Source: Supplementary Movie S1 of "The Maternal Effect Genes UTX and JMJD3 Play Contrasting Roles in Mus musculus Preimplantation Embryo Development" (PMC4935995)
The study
The authors inject siRNAs against UTX and/or JMJD3, two enzymes that remove the histone mark H3K27me3, into mouse MII oocytes, activate the oocytes without sperm (strontium chloride plus cytochalasin B), and follow the resulting parthenogenetic embryos in culture.

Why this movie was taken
It is the control for a live-imaging comparison with JMJD3 knockdown. The oocytes come from OG2 mice, which carry an Oct4-GFP transgene, and were injected with a control siRNA that matches no known gene. Green is GFP driven by the Oct4 promoter, a pluripotency reporter used here as a sign of embryo quality; grey is the transmitted-light image. Single panel, one embryo in view with parts of neighbours at the edges. The related figure legend says observation started at the morula stage, with selected images at 10-min intervals; the interval between movie frames is not stated. Original magnification ×200; no scale bar or clock is visible. The treatment is identified from the supplement's numbering, not from a label in the frames.

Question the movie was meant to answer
Where is the Oct4-GFP signal in a control embryo, how strong is it, and does it change over time?

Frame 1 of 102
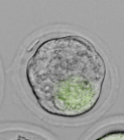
This is a mouse embryo made without sperm: strontium triggered the oocyte's calcium oscillations, and cytochalasin B blocked second polar body extrusion, keeping it diploid. Its cells divide inside the zona pellucida, the clear shell around it. In mouse embryos generally, blastomeres flatten together through E-cadherin adhesion at compaction. Outer polarised cells then become trophectoderm, which pumps fluid to form the blastocoel, while inner cells form the inner cell mass and keep Oct4. JMJD3 and UTX remove the repressive mark H3K27me3, and the study asks whether the oocyte's supply of them matters. This control, with both enzymes left intact, sets the baseline for Oct4 promoter activity.

The embryo is already compacted, at the late morula stage or perhaps just starting to cavitate: its cells share a smooth, gently lobed outline, and few individual borders can be made out. A small pale pocket beside the GFP-positive region could be early fluid or a vacuole, but no clear blastocoel is visible. The Oct4 reporter is on, yet weak and confined to one side. Those cells may be the future inner cell mass, or the transgene may simply be unevenly active; in one optical view, focus could also contribute. GFP is long-lived, so it reports accumulated expression rather than instantaneous promoter activity.

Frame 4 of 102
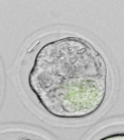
The outer cells on the GFP-negative flank are changing shape while the embryo stays compacted. Their once smooth shared surface first dents sharply where two cells appear to meet, then one cell bulges outward as the neighbouring surface flattens. Actomyosin in the cell cortex probably drives this, either by pulling on the junctions or by rounding up a cell for mitosis; no division is visible to decide between them.

The pale pocket beside the GFP-positive cells has not grown, and its dark rim briefly joined another line in a Y, like a junction between cells. That makes a cell border more likely than early fluid, and the embryo has not swollen as it would with a filling blastocoel.

Oct4-GFP stays in the same group of cells, so its uneven pattern is stable over this interval. The signal looks paler, but the transmitted light also brightened, so this need not mean the promoter is less active.

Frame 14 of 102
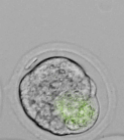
The outer cells keep reshaping, and the embryo still has not cavitated. On the GFP-negative flank a sharp cleft opens with a faint line running inward from it, as expected where two blastomeres meet, then flattens again by this frame. That reversibility suggests fluctuating cortical actomyosin tension at a junction rather than loss of adhesion; no division is visible.

Next to the GFP-positive cells, a clear, thin-walled bulge has newly appeared, with an indentation separating it from the GFP-positive lobe. Lacking granular cytoplasm, it could be a membrane bleb or a little fluid lifting a flattened outer cell. The embryo has not enlarged, so this is not yet evidence of a blastocoel.

The Oct4-GFP domain holds its place and now has a rounded, cell-like border, so it could be one large blastomere rather than the group I assumed. Its signal looks stronger, but the transmitted light dimmed at the same time, so increased reporter expression is possible, not established.

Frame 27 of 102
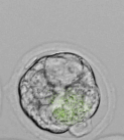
The embryo has begun to cavitate, turning from morula into early blastocyst. It stays compacted at first; then clear pockets appear abruptly among the GFP-negative cells, and by this frame a large rounded space occupies that side beneath a thin outer layer. The smaller pockets seem to have merged into it. In mouse embryos, Na+/K+-ATPase in the outer epithelium drives ions and water inward, tight junctions retain the fluid, and small lumens coalesce into the blastocoel. The embryo has barely enlarged, so this is early filling.

Oct4-GFP remains on the side facing the cavity, where an inner cell mass would lie, supporting that identity without proving it. The signal now forms separate patches with pale gaps, so several positive cells are more likely than the single large blastomere I suggested. Compared at similar transmitted light, the total reporter signal falls by about a quarter over the interval. Positive cells moving out of focus, bleaching or some loss of GFP could each do this.

The thin-walled bulge spread along the GFP-positive flank, then gave way to a clear, GFP-negative lobe projecting outside the embryo, probably a bleb or an excluded cell or fragment.

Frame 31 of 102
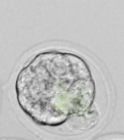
The young blastocoel has collapsed. The cavity first widens slightly beneath its thin outer layer, then its walls distort and new lines cross it, and within about two frames it is gone. The surrounding cells close in as lobes separated by clefts, then smooth over again. By this frame, granular cytoplasm fills the former cavity side, apart from a small ring that may be a leftover fluid pocket or vacuole, and the embryo is slightly smaller. Such collapses are common in mouse blastocysts: fluid escapes when the tight-junction seal gives way, often as outer cells divide or contract, and pumping can then refill the cavity. Which trigger acted here is not visible.

The clear lobe outside the embryo enlarges as the cavity disappears, so it may have taken up some of the fluid. Faint Oct4-GFP now reaches its base, so I was too firm in calling it GFP-negative, though overlap with positive cells is possible. The main Oct4-GFP domain survives the collapse in the same region; its paler look coincides with brighter transmitted light.

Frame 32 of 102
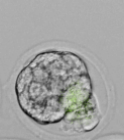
The clear lobe outside the embryo is turning into a cellular protrusion that carries Oct4-GFP. In a single frame it goes from smooth and nearly empty to granular and divided into several rounded bulges, and the reporter now extends well into it from the neighbouring GFP-positive cells. GFP in the lobe probably means that cytoplasm from one of those cells is flowing in, as when a bleb detaches from its cortex and cortical tension pushes the contents outward. A whole cell being squeezed out, or a damaged cell fragmenting, would look similar. This weakens my idea that the lobe mainly took up fluid from the cavity.

The main mass has drawn in slightly beside the lobe, consistent with material moving out. No blastocoel has re-formed, and the small ring is no longer distinct, so refilling has not visibly begun. Oct4-GFP inside the embryo looks stronger, but the transmitted light has dimmed again, so a real rise in expression is not established.

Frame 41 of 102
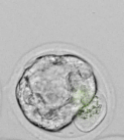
The embryo is cavitating again, so its outer epithelium has regained both its seal and its net fluid pumping after the collapse. The cells stay closely packed for several frames; then one small clear pocket opens deep among the GFP-negative cells and widens quickly into a large, sharply walled blastocoel. This time a single lumen grows, rather than several appearing together. The embryo has swollen modestly, its upper cleft is shallower, and cells are being pushed outward around the fluid, as hydrostatic pressure would do.

The external lobe's small bulges give way, in the very next frame, to one smooth, swollen membrane with granules clumped inside it, and a distinct border soon separates it from the embryo. That favours an excluded, damaged cell or fragment over the continuing cytoplasmic inflow I proposed.

Oct4-GFP falls abruptly as this happens: embryo and lobe together lose about a third of their signal in one frame at unchanged light, then stay low. Transfer into the lobe cannot explain it, because the lobe is included. Soluble GFP leaking from a ruptured cell in the lobe would fit its clear, swollen look; a focus change could also contribute. Promoter shutdown would act too slowly. What remains lies beside the cavity, at the border with the lobe and among its granules.

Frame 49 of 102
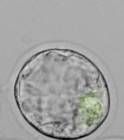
The embryo has become an expanded blastocyst: the outer epithelium holds its seal while fluid accumulates, stretching the trophectoderm into a thin, smooth shell. The blastocoel now fills most of the embryo, the clefts have flattened out, and the embryo has grown until little space remains beneath the zona, especially on its lower side. Most of this swelling came early and then slowed, perhaps because the zona began to resist, though slower pumping is also possible.

The Oct4-GFP-positive cells form a compact mass against the wall, with a sharp border facing the cavity, which strengthens their identity as inner cell mass.

The external lobe is squeezed between the expanding embryo and the zona until its outline is lost. Its dark granules now lie within the GFP domain, so it is probably flattened over or under the embryo; the lost border also leaves reincorporation possible, making exclusion less certain than I suggested. Overlap makes the patch look denser, but the signal of embryo and lobe together rises by about half at similar light, which overlap alone would not do. The surviving positive cells may be making more reporter, or expansion may have brought more of them into focus.

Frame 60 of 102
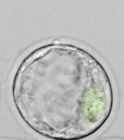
The blastocyst keeps expanding, but slowly: fluid pressure from the sealed epithelium now seems to be working against the zona. The embryo is only slightly wider, and the zona's outer edge has moved outward with it, so the shell itself is being stretched. Trophectoderm around the cavity shows flattened cells in profile, with a clear crescent on the side away from the inner cell mass that is probably thin cytoplasm, though fluid beneath the outer layer could look the same.

By this frame a small clear bump has appeared at the embryo's surface and pushes into the zona. It could be a trophectoderm bleb forced into a weak spot, perhaps the siRNA injection track, and might precede hatching; nothing has escaped yet.

Oct4-GFP stays in the compact mass facing the blastocoel, with a pale, GFP-poor rim toward the wall, as polar trophectoderm would give. Neighbouring granular cells remain GFP-negative. Frame-to-frame flicker follows the transmitted light, but at similar light the reporter rises by about a quarter to 40 per cent, mostly around frames 52 to 55, and then holds. Renewed Oct4 promoter activity in the inner cell mass would fit; positive cells moving into focus could look the same. The dark granules persist within the patch, so remnants of the lobe may still overlap it.

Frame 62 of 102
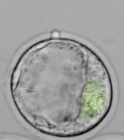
The blastocyst is still expanding, and fluid pressure is now pushing a small process through the zona. The clear bump has lengthened in each frame into a rounded bead joined to the embryo by a narrower neck, and its tip now reaches just beyond the zona's outer edge. Since the rest of the shell is intact, it probably passes through a pre-existing hole, such as the injection track, rather than a zone dissolved for hatching. It looks empty of granules and GFP, as a trophectoderm bleb would, so my statement that nothing had escaped no longer holds, although no whole cell has left.

The embryo is slightly larger and the zona a little thinner. The clear crescent opposite the inner cell mass first spreads along the wall, then divides into two lenses with a thin stretch between them. These could be neighbouring stretched trophectoderm cells or shifting fluid; no division is visible.

Oct4-GFP remains confined to the same inner cell mass. Its slightly deeper look coincides with dimmer transmitted light, so no rise in expression is established.

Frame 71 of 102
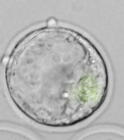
The blastocyst swells to its largest size yet, then abruptly loses pressure: it widens steadily, stretching the zona thinner, until within a single frame, at 70, its diameter drops by about 7 per cent and the zona thickens again. The blastocoel stays open, so this is a partial collapse that costs roughly a fifth of the volume, probably fluid escaping through a leaking junction or contracting trophectoderm; the trigger is not visible. By this frame it is already widening slightly again.

A second clear bead emerges through the zona where the clear crescent lay, and both beads grow during swelling and shrink with the collapse. They behave like pressure-driven trophectoderm projections still connected to the embryo. Two exits make a single injection track an incomplete explanation; two punctures or local zona weakening are possible.

The Oct4-GFP-positive inner cell mass is flattened against the wall while pressure is high, then rounds up and bulges into the cavity as the neighbouring wall buckles inward. A clear lobe holding a bright droplet appears at its cavity face, perhaps a bleb or a displaced cell. Faint GFP reaches toward it. Total reporter signal eases down by about 15 to 20 per cent at similar light, mostly before the collapse; focus or bleaching could account for so small a change.

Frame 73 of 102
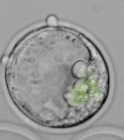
The blastocyst is refilling after its partial collapse, so the trophectoderm has resealed enough for pumping to outpace leakage. The embryo widens slightly in each frame, and the bead at the top lengthens and rounds up outside the zona, again behaving as a projection that follows internal pressure.

The inner cell mass, meanwhile, is reshaping quickly at its cavity face. The clear lobe with its bright droplet is gone within one frame, replaced by a granular, GFP-positive lobe; a smooth, nearly granule-free sphere then stands out sharply beside it. This rapid turnover makes blebbing more likely than the displaced cell I offered earlier: cortical tension can push cytoplasm into membrane detached from its cortex. A dying or rounding cell remains possible for the sphere, whose faint outline was present before, so focus may add to its sharpness.

Oct4-GFP now separates into lobes divided by a dark cleft, probably individual cells or small groups, with faint signal entering the sphere's base. The signal is redistributed with the cells, with no clear rise in expression.

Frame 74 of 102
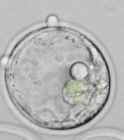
The inner cell mass is rounding up at its cavity face: the pointed and cleft lobes of the previous frame have drawn into one smooth-edged, granular, Oct4-GFP-positive ball. Adhesion between neighbouring cells plus cortical actomyosin tension could do this, as could one large cell rounding; internal borders are too unclear to tell, and no division is visible.

The clear sphere beside it is now almost a full circle with a sharp rim, touching the mass but GFP-free, so the faint signal I placed at its base was probably overlap. Having persisted and rounded rather than retracted, it looks less like a short-lived bleb and more like a sealed-off vesicle or a swollen, dying cell.

Oct4-GFP has nearly vanished from the region nearer the wall, and the total is a little over half what it was two frames earlier under the same light, so brightness is not the cause. Stable GFP would not decay in one frame. The positive cells there may have left focus, or some may have ruptured and released their GFP, since the tissue left behind is a tangle of vesicles and lines. The blastocyst widens slightly again, so refilling continues.

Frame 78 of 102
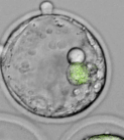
The Oct4-GFP-positive part of the inner cell mass is compacting into a smaller, tighter ball, about a fifth of the blastocyst's width, so it probably holds only a few cells. Adhesion and cortical tension could draw them together. GFP brightens as the ball shrinks, beginning before the transmitted light dims in this frame, so lighting alone does not explain it. Stacking into a thicker mass would concentrate the signal, but the total also rises by about a quarter, so better focus probably contributes; a sudden surge in promoter activity is less likely. The total still stays below its level before the inner cell mass broke up.

The ball briefly overlaps the clear sphere, then separates to a neat contact. This supports overlap as the source of the earlier faint signal and suggests a distinct, persistent vesicle or swollen cell. Bright droplets and a fleeting pale lobe appear along the GFP-poor tissue beside the ball, perhaps blebbing or fragments of dying cells; no death marker can confirm that.

The blastocyst hardly widens, so refilling has nearly levelled off, while the top bead stays extended and slightly larger, implying that pressure is maintained.

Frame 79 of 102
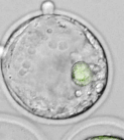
The clear sphere beside the Oct4-GFP-positive ball has disappeared within one frame, leaving only a faint pale patch where it sat. Such a sudden loss suits a swollen membrane bubble that ruptured or was pulled back by cortical contraction, though it could also have moved out of focus. It weakens my reading of a distinct, persistent vesicle or swollen cell. The ball has not enlarged as it would if it had absorbed that volume.

Freed of that contact, the ball shows an almost complete, smooth, slightly oval border and is a little narrower, consistent with one rounded cell or a few tightly adherent ones under cortical tension. The tissue toward the wall remains full of vesicles, and one droplet stands out more sharply, so blebbing or fragmentation probably continues there.

Oct4-GFP stays within the ball; its paler look coincides with brighter transmitted light and does not establish lower expression. The blastocyst widens very slightly, so its epithelium still holds pressure.

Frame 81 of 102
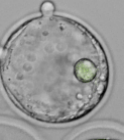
The Oct4-GFP-positive ball is rounding up further and shifting along the inner wall of the blastocyst. Its slightly oval outline becomes almost circular, with a continuous dark rim, as cortical tension or osmotic swelling would produce. The vesicle-filled tissue beside it thins against the wall, and only narrow contacts and faint strands remain visible, so the ball may be loosening from its neighbours. At about a fifth of the embryo's diameter, it seems large for a typical inner cell mass cell; a few tightly sealed cells, or one swollen or undivided blastomere, could explain it. The clear, GFP-poor patch near its upper edge may be a vacuole.

GFP looks weaker although the transmitted light is dimmer, so lighting is a poor explanation this time. Focus, dilution by swelling or leakage from a damaged cell remain possible; promoter shutdown would act too slowly. Bright droplets persist nearby, but the trophectoderm still holds pressure: the blastocyst widens slightly and the top bead swells.

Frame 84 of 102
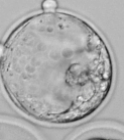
The Oct4-GFP-positive ball has probably lysed. It swells by about a tenth in diameter while keeping its smooth, dark rim, then within a single frame, between 82 and 83, the rim breaks up, leaving a ragged, granular remnant with no detectable GFP. Swelling followed by abrupt loss of the boundary fits membrane rupture, with soluble GFP diffusing into the blastocoel; promoter shutdown could not clear such a stable protein so fast. The slightly brighter transmitted light cannot explain it, because the ball was plainly visible earlier under brighter light still. The neighbouring embryo gives no comparison here, since only its dark edge remains in view. What I called compaction and rounding now looks more like a cell, or a few sealed cells, in trouble. The trigger, perhaps imaging stress or parthenogenetic weakness, is unknown.

The tissue along the adjacent wall thickens and looks more vesicular, with a ridge projecting into the cavity, possibly cells contracting or fragmenting. The trophectoderm still holds pressure: the blastocyst widens and the top bead extends further.

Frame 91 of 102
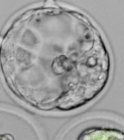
The blastocyst keeps swelling to its largest size in the movie so far, then partly collapses within one frame, the third volume loss. Its diameter falls by about 8 per cent, roughly a fifth of its volume. The wall buckles, a cleft cuts in beside the thickened inner tissue, the zona thickens, and the embryo pulls away from the bead's neck, all consistent with fluid escaping. On the GFP-negative side, trophectoderm cells seen face-on become dense polygons with clear borders, as when stretched cells contract and thicken. Faint outlines of these cells are visible for several frames and sharpen one frame before the shrinkage, so contraction may have helped expel the fluid, although a focus shift is possible.

Oct4-GFP stays absent here while a neighbouring embryo again glows clearly, so lighting or failed detection cannot explain the loss. This strengthens lysis of the positive cells. The remnant regained a smooth but GFP-negative outline, perhaps a resealed membrane ghost, so "ragged" was only a passing state; it has now broken into a clear vesicle and a dark granular body, as dying cells often do.

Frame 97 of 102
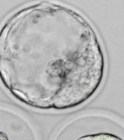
The third collapse first deepens and then reverses. The embryo shrinks a further 5 per cent in diameter in the next frame, opening a gap beneath the zona, and only then widens slowly, so the trophectoderm has resealed and is again accumulating fluid. As it refills, the outer cleft shrinks to a notch, and the dense polygonal cells flatten out of view as clear lenses reappear along the opposite wall, as expected of restretched trophectoderm. The top bead's long neck is lost as the collapse deepens, leaving a low bump beneath the zona that does not re-extend despite rising pressure; the projection probably retracted or pinched off.

The vesicular inner tissue consolidates into a thick, granular mass with a clearer cavity border, suggesting adherent surviving cells. Within it, weak Oct4-GFP patches reappear at frame 94 under bright transmitted light, so the signal is real; they look clearest at 95, when the light happens to dim, then fade. A few weakly positive cells may have come into focus as the tissue thickened, or cells may have engulfed GFP-containing debris, as mouse blastocyst cells do with apoptotic neighbours (PMC8085119); autofluorescence is possible. Reporter loss was therefore less complete than I suggested. The lysed remnant breaks up further into a granular clump.

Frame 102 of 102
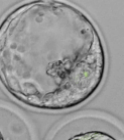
The blastocyst keeps refilling: it widens slightly, and the last notch in its surface smooths out by about frame 100, so the trophectoderm is sealed and pumping. Away from the inner mass, its wall thickens into folds, and over the last two frames a rounded lobe bulges into the cavity without any loss of volume. This could be a trophectoderm cell rounding up or blebbing, or a cell coming into focus; no division is visible.

Within the granular inner mass, weak Oct4-GFP gathers into one small spot that strengthens from frame 99, before the light dims in the last frame, with a faint patch beside it. The spot is far smaller than the cells seen here, whereas free GFP normally fills a cell. That favours engulfed debris or a condensed fragment over the healthy positive cells I suggested, though autofluorescence remains possible. The lysed remnant persists as a vesicular clump.

This control thus ends with a pressurised trophectoderm but little Oct4-GFP, after an early regional signal was largely lost, apparently through cell lysis.

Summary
A blastocyst forms when outer cells seal together, pump fluid inward and become trophectoderm, while Oct4 stays high in the inner cell mass. This compacted parthenogenetic morula (frame 1) already carried Oct4-GFP on one side. It cavitated from frame 25, collapsed completely by 31 and started again by 38–41 with a single growing lumen. A clear lobe beside the positive cells became granular and GFP-positive outside the main mass (32), then turned into a swollen membrane with clumped granules as a third of the GFP disappeared in one frame (33). By 49 the embryo was an expanded blastocyst, its GFP-positive cells grouped against the wall like an inner cell mass, and their signal recovered (41–58). Pressure stretched the zona and pushed clear beads through it (59–69). Partial collapses followed at 70 and 91–92, and the embryo refilled each time, so the trophectoderm could repeatedly reseal and pump. The GFP-positive cells fared worse. After the collapse at 70 their mass broke up, and the remaining signal rounded into a ball (74–82) that probably lysed between 82 and 83, leaving a vesicular clump. At frame 102 a granular, mostly GFP-negative inner mass and a pressurised trophectoderm remained.

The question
The movie answers this partly. Oct4-GFP lies on one side of the morula (frames 1–32), then in an inner-cell-mass-like group beside the cavity (49–73), and finally in one ball (75–82). It does change. Compared at similar transmitted light, total signal is steady to about frame 18, slips by about a quarter by 27, and is about 60 per cent below its start at 33–41. It then roughly doubles to a plateau at 54–62, still slightly below the start, eases down to 73, and falls by nearly half at 74. A partial recovery (75–78) is followed by decline and disappearance at 83; only faint patches return from 94 and a small spot at 102. The abrupt losses accompany visible damage or break-up of positive cells and suggest cell death rather than promoter shutdown. The rise at 41–58 could be renewed expression, but focus was not controlled. Absolute strength cannot be judged because transmitted light varies and no intensity scale is given. One embryo cannot define the control, and knockdown is not shown.

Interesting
First, Oct4-GFP is regional in the morula (frame 1), although Oct4 is normally uniform up to the mouse morula (PMC3669238). The transgene may be silenced in some cells, or positive cells may lie out of focus. I am moderately confident of the pattern, but not its cause. Confocal stacks with Oct4, Cdx2 and Nanog staining would test this.

Second, positive cells are apparently lost twice, at 33 and at 83, each time leaving a membrane with clumped granules, while the trophectoderm keeps pumping. Inner cells may be more vulnerable because of parthenogenetic defects, injection or light exposure. Lysis is likely at 83 and plausible at 33; selective vulnerability is a guess. A membrane-impermeant dye, caspase reporter and unimaged, uninjected and fertilised controls would help, and Z-stacks could show whether the final spot is engulfed debris.

Third, the beads lengthen with swelling and shrink with collapse (60–92), as pressure-driven projections through zona holes would. I am fairly confident about pressure, unsure whether injection made the holes: in mouse parthenotes a hole of about 5 µm, but not 1 µm, let a small cell mass emerge early (PMC5911372). A membrane label, pressure measurements and uninjected embryos would test both.

